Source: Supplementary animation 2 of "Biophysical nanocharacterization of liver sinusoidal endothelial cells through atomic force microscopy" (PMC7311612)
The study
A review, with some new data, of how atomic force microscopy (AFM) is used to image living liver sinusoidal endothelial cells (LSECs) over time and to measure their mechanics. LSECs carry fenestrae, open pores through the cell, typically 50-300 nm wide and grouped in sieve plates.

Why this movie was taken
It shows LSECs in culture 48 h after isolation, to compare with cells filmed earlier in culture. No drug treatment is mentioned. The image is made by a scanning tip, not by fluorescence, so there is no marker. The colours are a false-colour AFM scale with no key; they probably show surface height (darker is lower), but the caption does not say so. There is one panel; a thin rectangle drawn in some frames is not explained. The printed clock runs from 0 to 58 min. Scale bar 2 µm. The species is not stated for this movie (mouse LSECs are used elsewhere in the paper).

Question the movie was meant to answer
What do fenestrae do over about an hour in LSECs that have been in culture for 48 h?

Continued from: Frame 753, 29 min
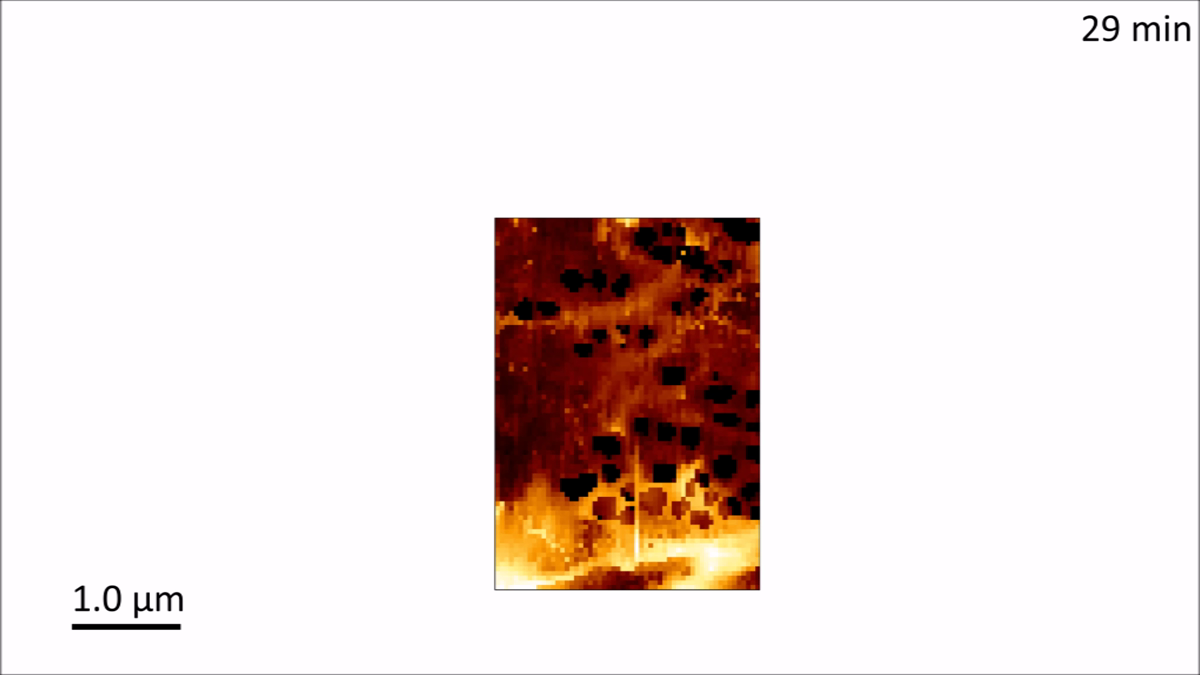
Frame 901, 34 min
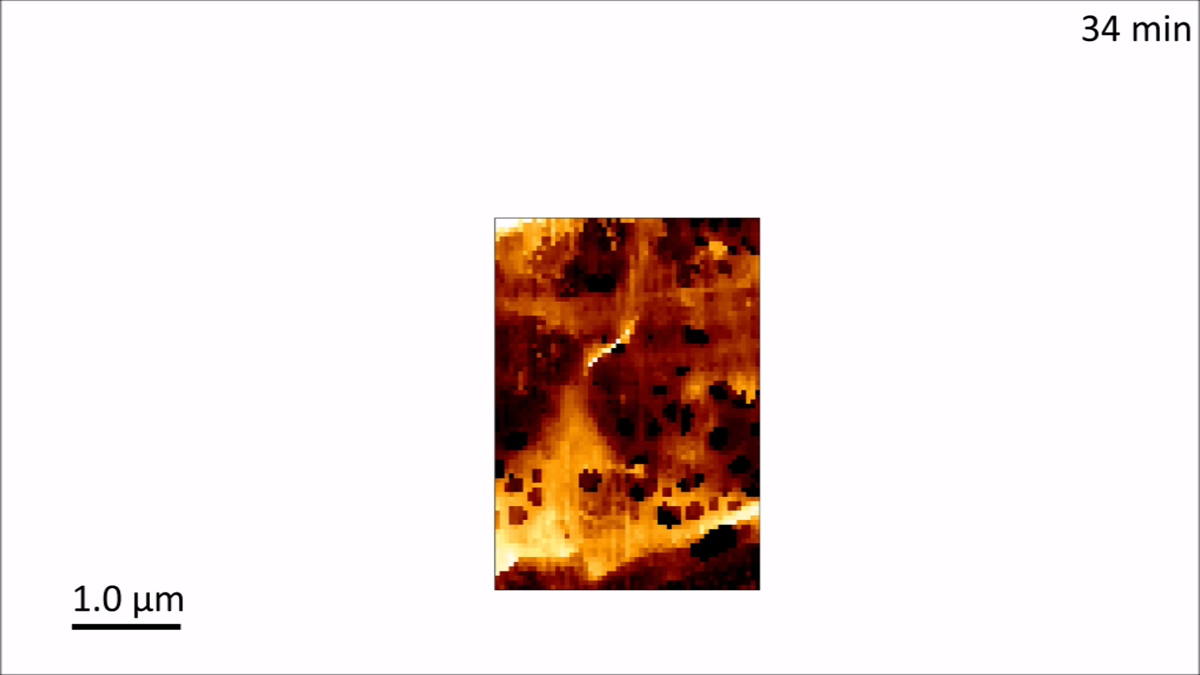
The endothelial cell rebuilds a dense sieve plate, then draws its thin cytoplasm into a raised wedge as some neighbouring pores disappear. By 30 min the raised margin has receded and about thirty deep pores fill the plate, where pits with raised floors had dominated the edge. Thickening of this margin is thus reversible within a minute, and the return of deep pores need not mean that closed ones reopened, because thinner cytoplasm alone would bring their floors down.

From 32 min thick cytoplasm advances again and raised pits return. A mound at the margin becomes a peak, and by 34 min a wedge tapering into a thin, sharp strand. This shape suggests tension along an actin cable, though a membrane fold is possible. Beside the strand, a row of three pores is reduced to about one.

Farther out, an opening about 0.5 µm wide replaces a row of pores at 32 min, probably by merging, then shrinks within a minute. Conversely, a gap beyond the ridge widens from about 0.1 to 0.4 µm between 32 and 34 min, consistent with pulling there, though tip force could contribute.

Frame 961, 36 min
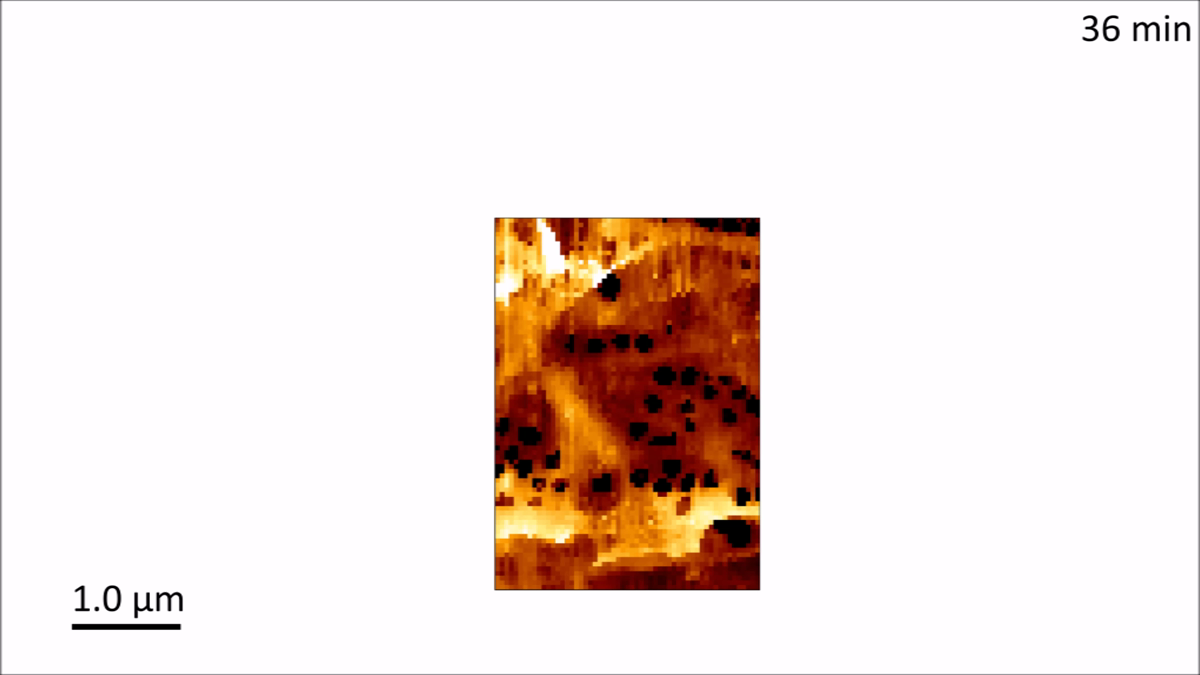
The endothelial cell lets the raised wedge and strand in its thin cytoplasm collapse, and pores return there within two minutes. The thin strand at the wedge's tip has gone by 35 min, and the wedge, first blunted, becomes a slanting ridge by 36 min. Such quick loss suits a slackening actin cable or a flattening fold better than a stable bundle.

Pores return where the strand ran: a few scattered openings at 35 min, then a row of four, each roughly 150-180 nm wide, at 36 min. The row of three reduced at 34 min may thus have been squeezed or hidden rather than permanently lost. As raised cytoplasm at the plate margin recedes, deep pores also multiply on both sides of the ridge and raised pits become fewer. Those pits had been about as deep from rim to floor as the deep pores register now, so thinning of the sheet around pores that were already there explains much of this without reopening.

Farther out, thick cytoplasm covers the previously low area and forms sharp peaks, so spreading there accompanies thinning here. The gap beyond the margin narrows at 35 min, then partly reopens, so its widening was not a steadily growing tear.

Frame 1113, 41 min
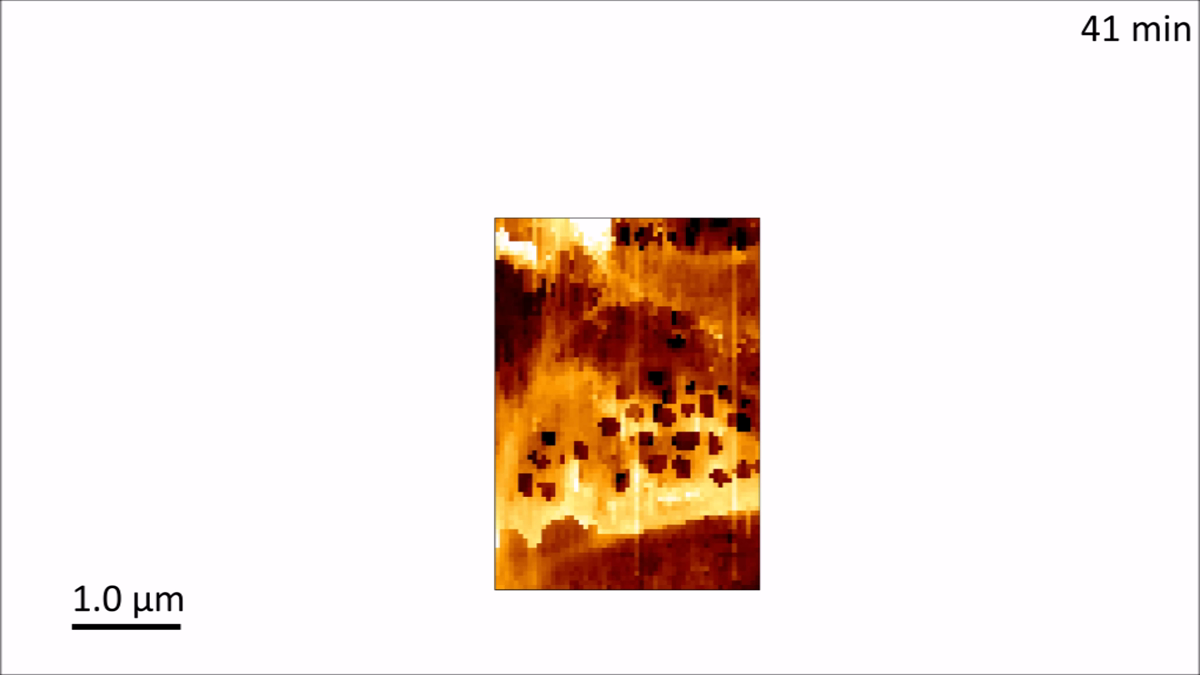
The endothelial cell first condenses its fenestrae into two bounded sieve plates, then raises first one plate and then the other without erasing most pores. By 38 min the row of four is lost as raised cytoplasm spreads over its position, and the larger plate becomes a sharply rimmed oval of about twenty deep pores. The smaller plate rises by 39 min into a round cluster of pits with raised floors while the larger stays low. The larger one follows almost entirely between 40 and 41 min.

The thick margin and the low ground beyond it keep nearly the same level as the larger plate rises, so a simple levelling offset is an unlikely cause. The sheet probably fills with cytoplasm or lifts. The pits are at least as deep from rim to floor as the low plate's pores had registered, so the rise does not show that they closed; they may be open channels through thicker cytoplasm or rings with a floor. In other LSEC work, actin rings surround individual fenestrae in both open and closed states, and opening has been proposed to need a cell height below about 300-400 nm (PMC8473804), but heights here are uncalibrated.

The gap beyond the margin acquires raised material at 38 min and is gone a minute later, probably sealed by spreading cytoplasm, though movement out of view is possible.

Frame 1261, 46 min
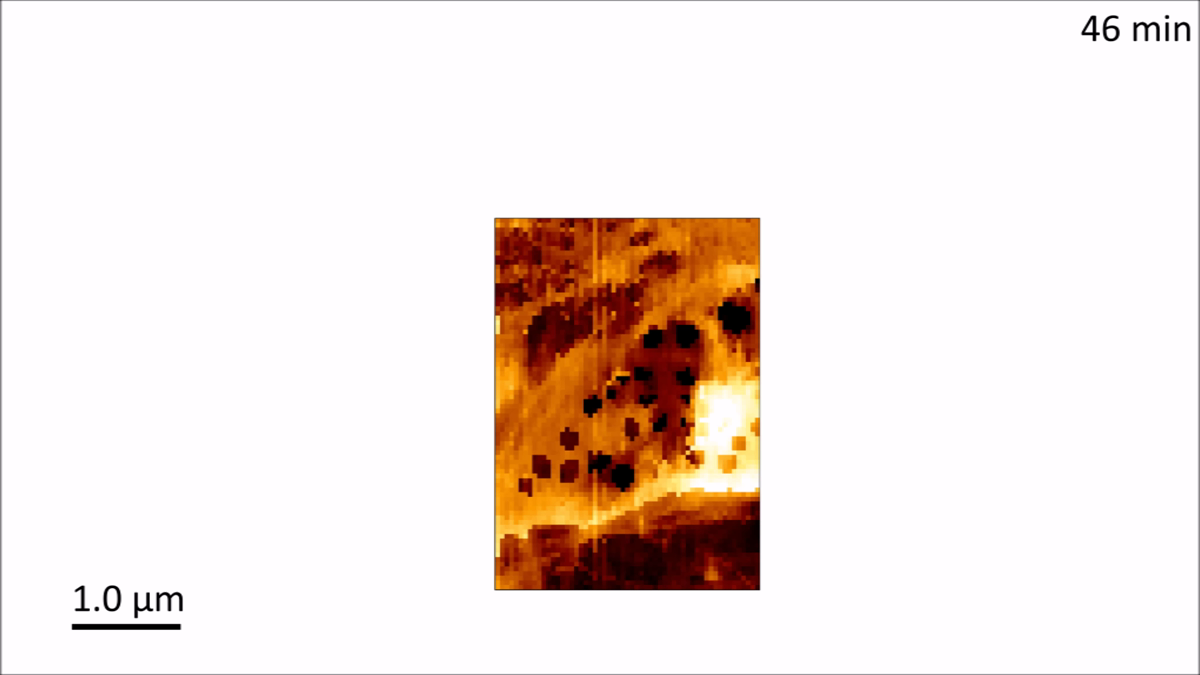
The endothelial cell divides its uniformly raised sieve plate into two states: one part swells and loses its pits, while the part beside it thins and regains deep pores. A mound rises near the thick margin at 42 min, and by 44 min it has become a raised patch holding about ten pits. The patch shrinks at 45 min, uncovering an irregular deep opening at its border, then by 46 min covers that ground as a nearly smooth block with only about three pits. Local inflow of cytoplasm or an organelle beneath could lift the membrane and close the fenestrae. Part of the block exceeds the height scale, however, so pits there may be hidden, and others may have moved out of view.

Between the block and the persistent pit group on the other side, a low trough with deep pores opens by 46 min. Near the margin, one pit in a row of four deepens at 44 min although the cytoplasm around it stays about as high as around its neighbours, and a deep pore remains there. This is better evidence that a single fenestra opens than deepening of a whole plate is, though a slightly wider pore would also let the tip in. Farther out, raised cytoplasm and a slanting band cover former low areas, and pores there disappear or move away.

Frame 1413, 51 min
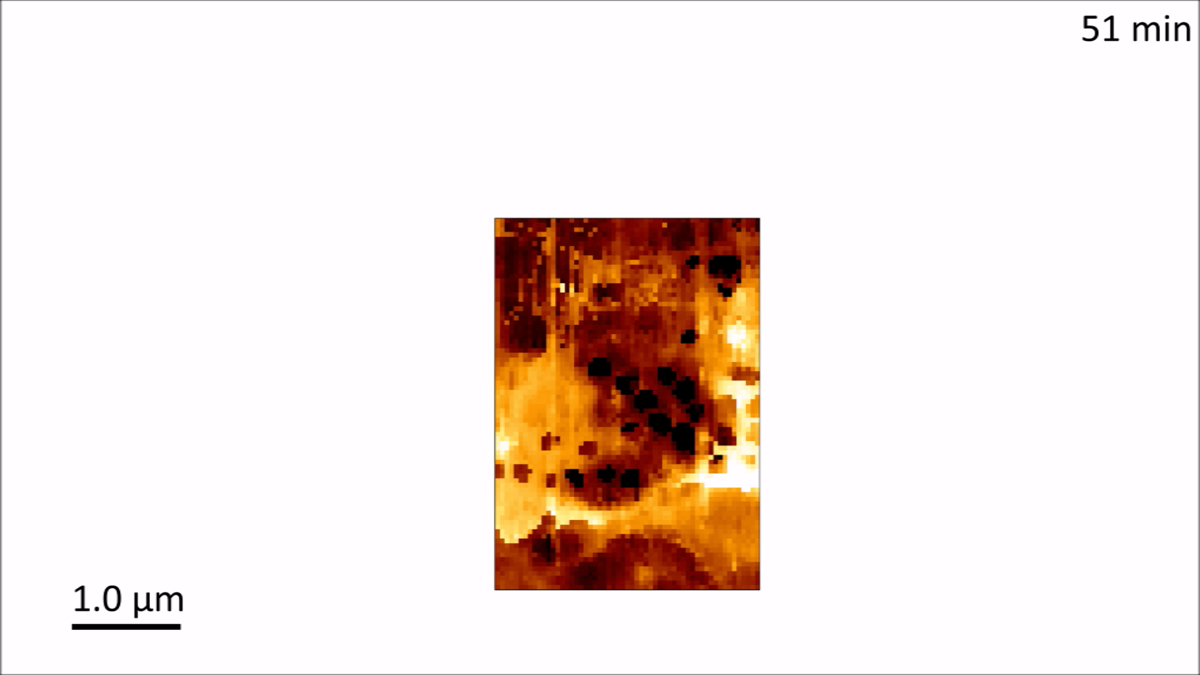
The endothelial cell reopens much of the ground it had swollen shut and reassembles a sieve plate there. Most of the block cannot be judged at 47 min because the scan lines across it are missing. By 48 min deep pores occupy the near part of its former place, so the swelling there lasted no more than about two minutes. By 49 min more than a dozen pores form a compact plate, which then loosens to about ten by 51 min. Pits also reappear in the block's remnant, so at least some of the loss at 46 min was reversible or hidden.

The trough extends toward the margin, where a neighbouring pit deepens by 47 min while its rim stays high, and a deep pair becomes a row of three, supporting pore-by-pore opening. Outflow of cytoplasm or relaxing cortical tension could thin the sheet this way.

Closure runs alongside: a pair beyond the plate shrinks by 49 min and is one tiny pore by 51 min, while the raised pits opposite the block narrow, though tip access may contribute. The marginal pores hardly move, so simple drift cannot explain these differences.

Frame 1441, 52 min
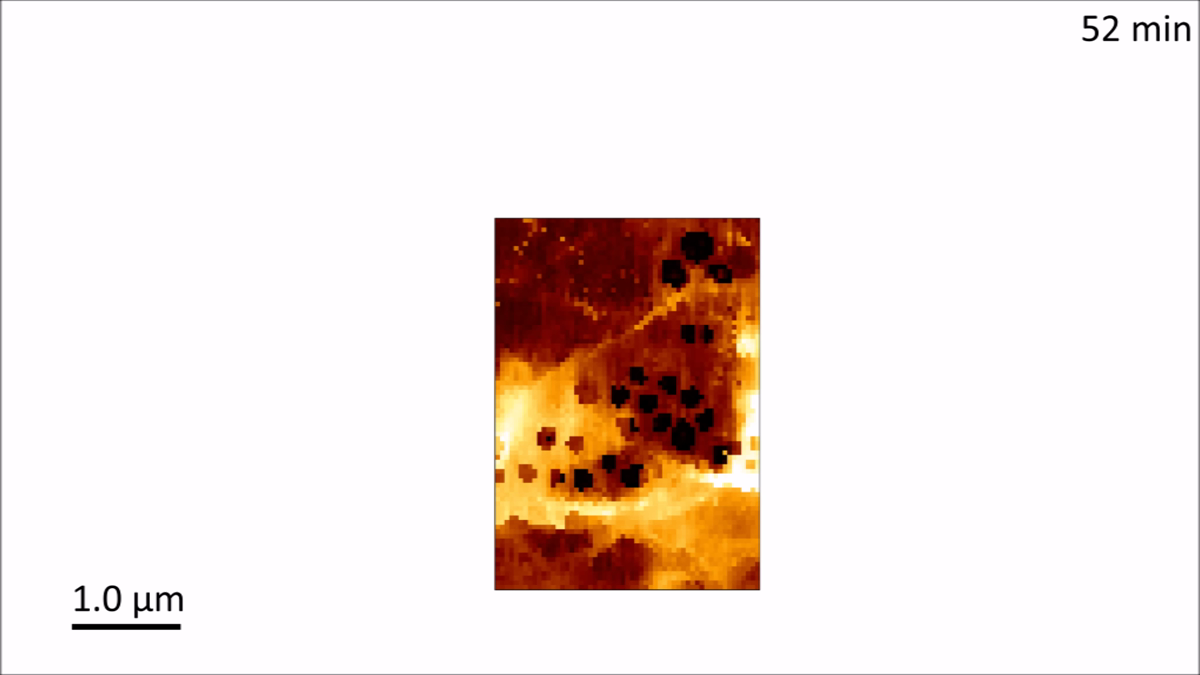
The endothelial cell reopens fenestrae around a sieve plate that otherwise keeps its layout. Beyond the plate, the lone tiny pore is a pair again, so the closure I described up to 51 min was at least partly reversible. A deep pore about 200 nm wide now sits at the raised margin where only a tiny one showed, and two shallow pits in the thick cytoplasm gain small deep spots, probably the start of opening or better tip access. Porosity is not rising everywhere: a small pore at the plate's edge becomes mostly a shallow pit.

A straight raised strand now separates the plate from low, almost pore-free cytoplasm and runs toward three pores, the widest about 0.3 µm. It could be a tensed actin bundle dividing two cytoplasmic territories, or a membrane fold or cell border. Poor tip tracking there at 51 min means it may have existed already, so neither its formation nor the apparent flattening beside it can be timed.

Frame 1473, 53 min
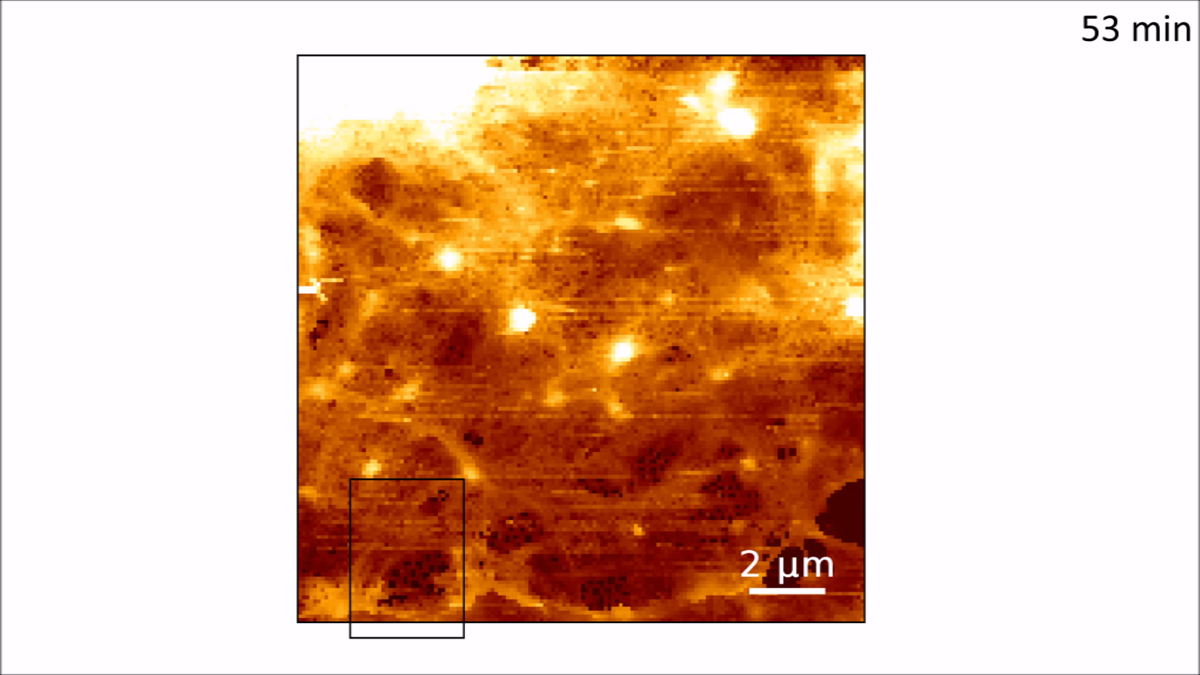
After nearly an hour of local turnover, the endothelial cell still carries several separate sieve plates, so remodelling has not emptied it of fenestrae. The wide scan shows at least six clusters, most about 1-2 µm across, mainly in low cytoplasm away from a very high region that is probably thick cell-body cytoplasm. The rectangle probably marks the area followed in detail: it holds a perforated plate near a raised margin and a smaller group above. Pores here are only one or two pixels wide, so none can be scored as opened or closed since 52 min.

At the edge of the field lies a smooth, flat-floored gap about 1.7 µm high and at least 1.2 µm wide, with smaller gaps nearby. These probably expose the substrate, through tearing, pore fusion or separation of cells. If this is one of the roughly 1 µm gaps seen at 6 min, it has widened, but that match is uncertain.

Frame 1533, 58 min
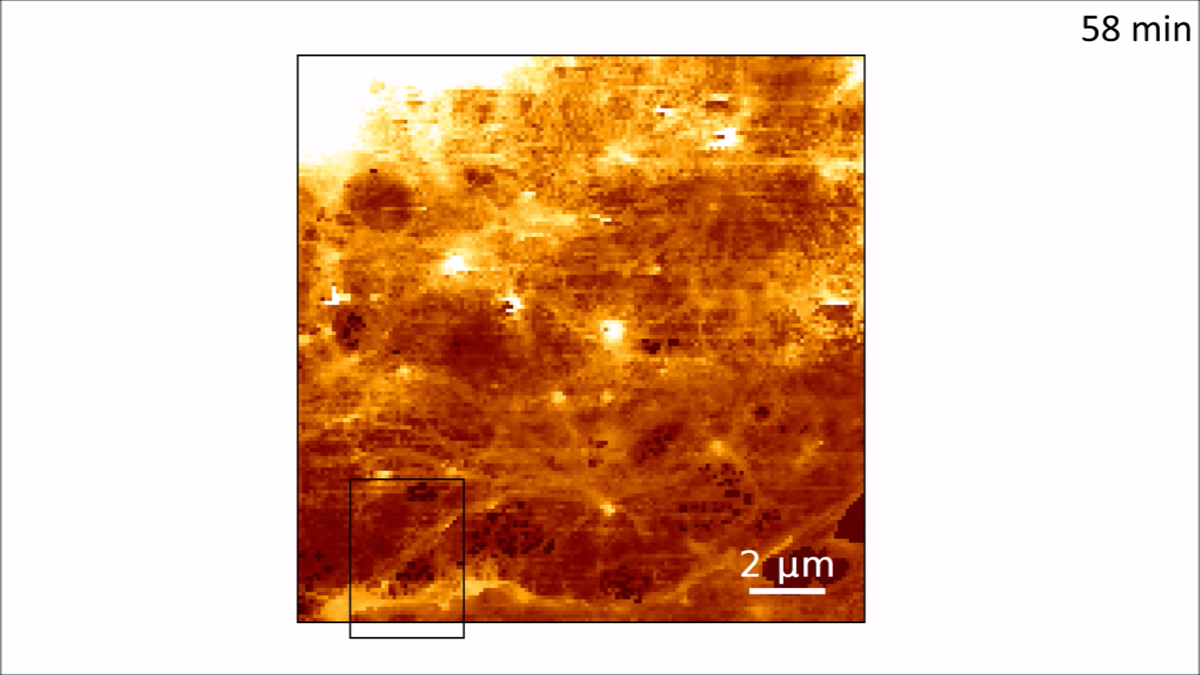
The endothelial cell redistributes its fenestrae between neighbouring sieve plates over these five minutes, without losing porosity as a whole. Inside the rectangle the marginal plate shrinks from about 1.8 to 1.0 µm across, while the plate just outside it spreads from about 1.5 to 2.3 µm and shows more pores. A slanting strand now runs between them and the margin is drawn into a continuous ridge. Both could be actin bundles under tension that divide the thin sheet, though membrane folds or a cell border would look similar.

Elsewhere one compact plate loosens, a small group near the far side becomes a clear cluster, and a row of pores disappears. Raised spots and plates shift in different directions, so drift alone cannot explain this.

The large gaps change in opposite ways. The edge gap narrows to about 0.7 µm, while two smaller gaps beside it join into one about 2.3 µm long and 1.2 µm wide, and a straight strand now runs between the two. Cytoplasm may have spread over one gap while the bridge dividing the others broke or withdrew, although the edge gap may also have moved partly out of view. At 48 h, then, fenestrae remain dynamic and plates outlast many individual pores.

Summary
These liver sinusoidal endothelial cells keep their fenestrae in sieve plates within low, presumably thin cytoplasm, and continually rearrange them. At 0-6 min, separate plates were present while gaps about 1 µm wide appeared and disappeared. From 14 to 20 min, pores shifted relative to one another, and wide openings gave way to smaller ones within a minute or two. Thick cytoplasm, raised strands and porosity then changed together: a compact plate formed by 25 min, raised cytoplasm lifted its edge at 29 min, and low cytoplasm with deep pores was back at 30 min. A wedge and strand rose by 34 min, had collapsed by 36 min, and a pore row returned. Two plates were raised in turn from 39 to 41 min with most pores still outlined. One area swelled almost smooth by 46 min, and much of it was perforated again by 48-49 min. At 58 min plates persisted in a changed arrangement, while one large gap narrowed and two others joined. Changes in actomyosin tension and cytoplasmic flow may drive this, but neither was imaged.

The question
The movie answers partly. At 48 h, fenestrae are not static: they move relative to their neighbours, appear, disappear, merge or divide, and regroup within minutes, while some plates outlast many of their pores. The detailed scans at 18-20, 25-30, 34-36 and 46-51 min show this best; the wide scans at 0, 53 and 58 min show that porosity persists. Other AFM work gives fenestrae a lifespan of about 20 min and reports slower dynamics with time in culture (PMC8473804); no younger culture is shown in this movie to test the slowing. True opening and closure are less certain. Individual pores cannot always be matched, the tip may not reach pore floors or may disturb the cell, and pits in raised cytoplasm are about as deep from their own rims as deep pores register. The clearest candidates for opening are single marginal pits that deepen while their rims stay high (44 and 47 min). The wide scans are too coarse to count net gain or loss.

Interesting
1. Plates rose separately while their pores kept their outlines (39-41 min). Rim-to-floor depth was not visibly lost, so pores may persist as channels through thicker cytoplasm, or as rings with a floor. I am fairly sure of the staggered order, but unsure whether the pores stayed open. AFM with super-resolution actin and membrane imaging, then electron tomography of the same cell, would test this.

2. Raised strands came and went with local porosity (34-36 min): a row of pores shrank beside a strand and a row returned after it vanished. At 25 min a straight strand had become a curved rim around a plate, as actin fibres do when actomyosin is inhibited (PMC9456121). Tension may squeeze pores shut or hide them, and slackening may let plates form. The timing is visible; cause and composition are guesses. Live actin labelling with mild myosin or ROCK inhibition could test it, as could lower tip force.

3. Some low cytoplasm stayed almost pore-free beside perforated plates (16, 20, 29 min). Thinness may be insufficient without local spectrin or membrane organisation. I am confident of the pattern, less so that low means thin. Correlative electron microscopy with spectrin and membrane-order imaging would help.

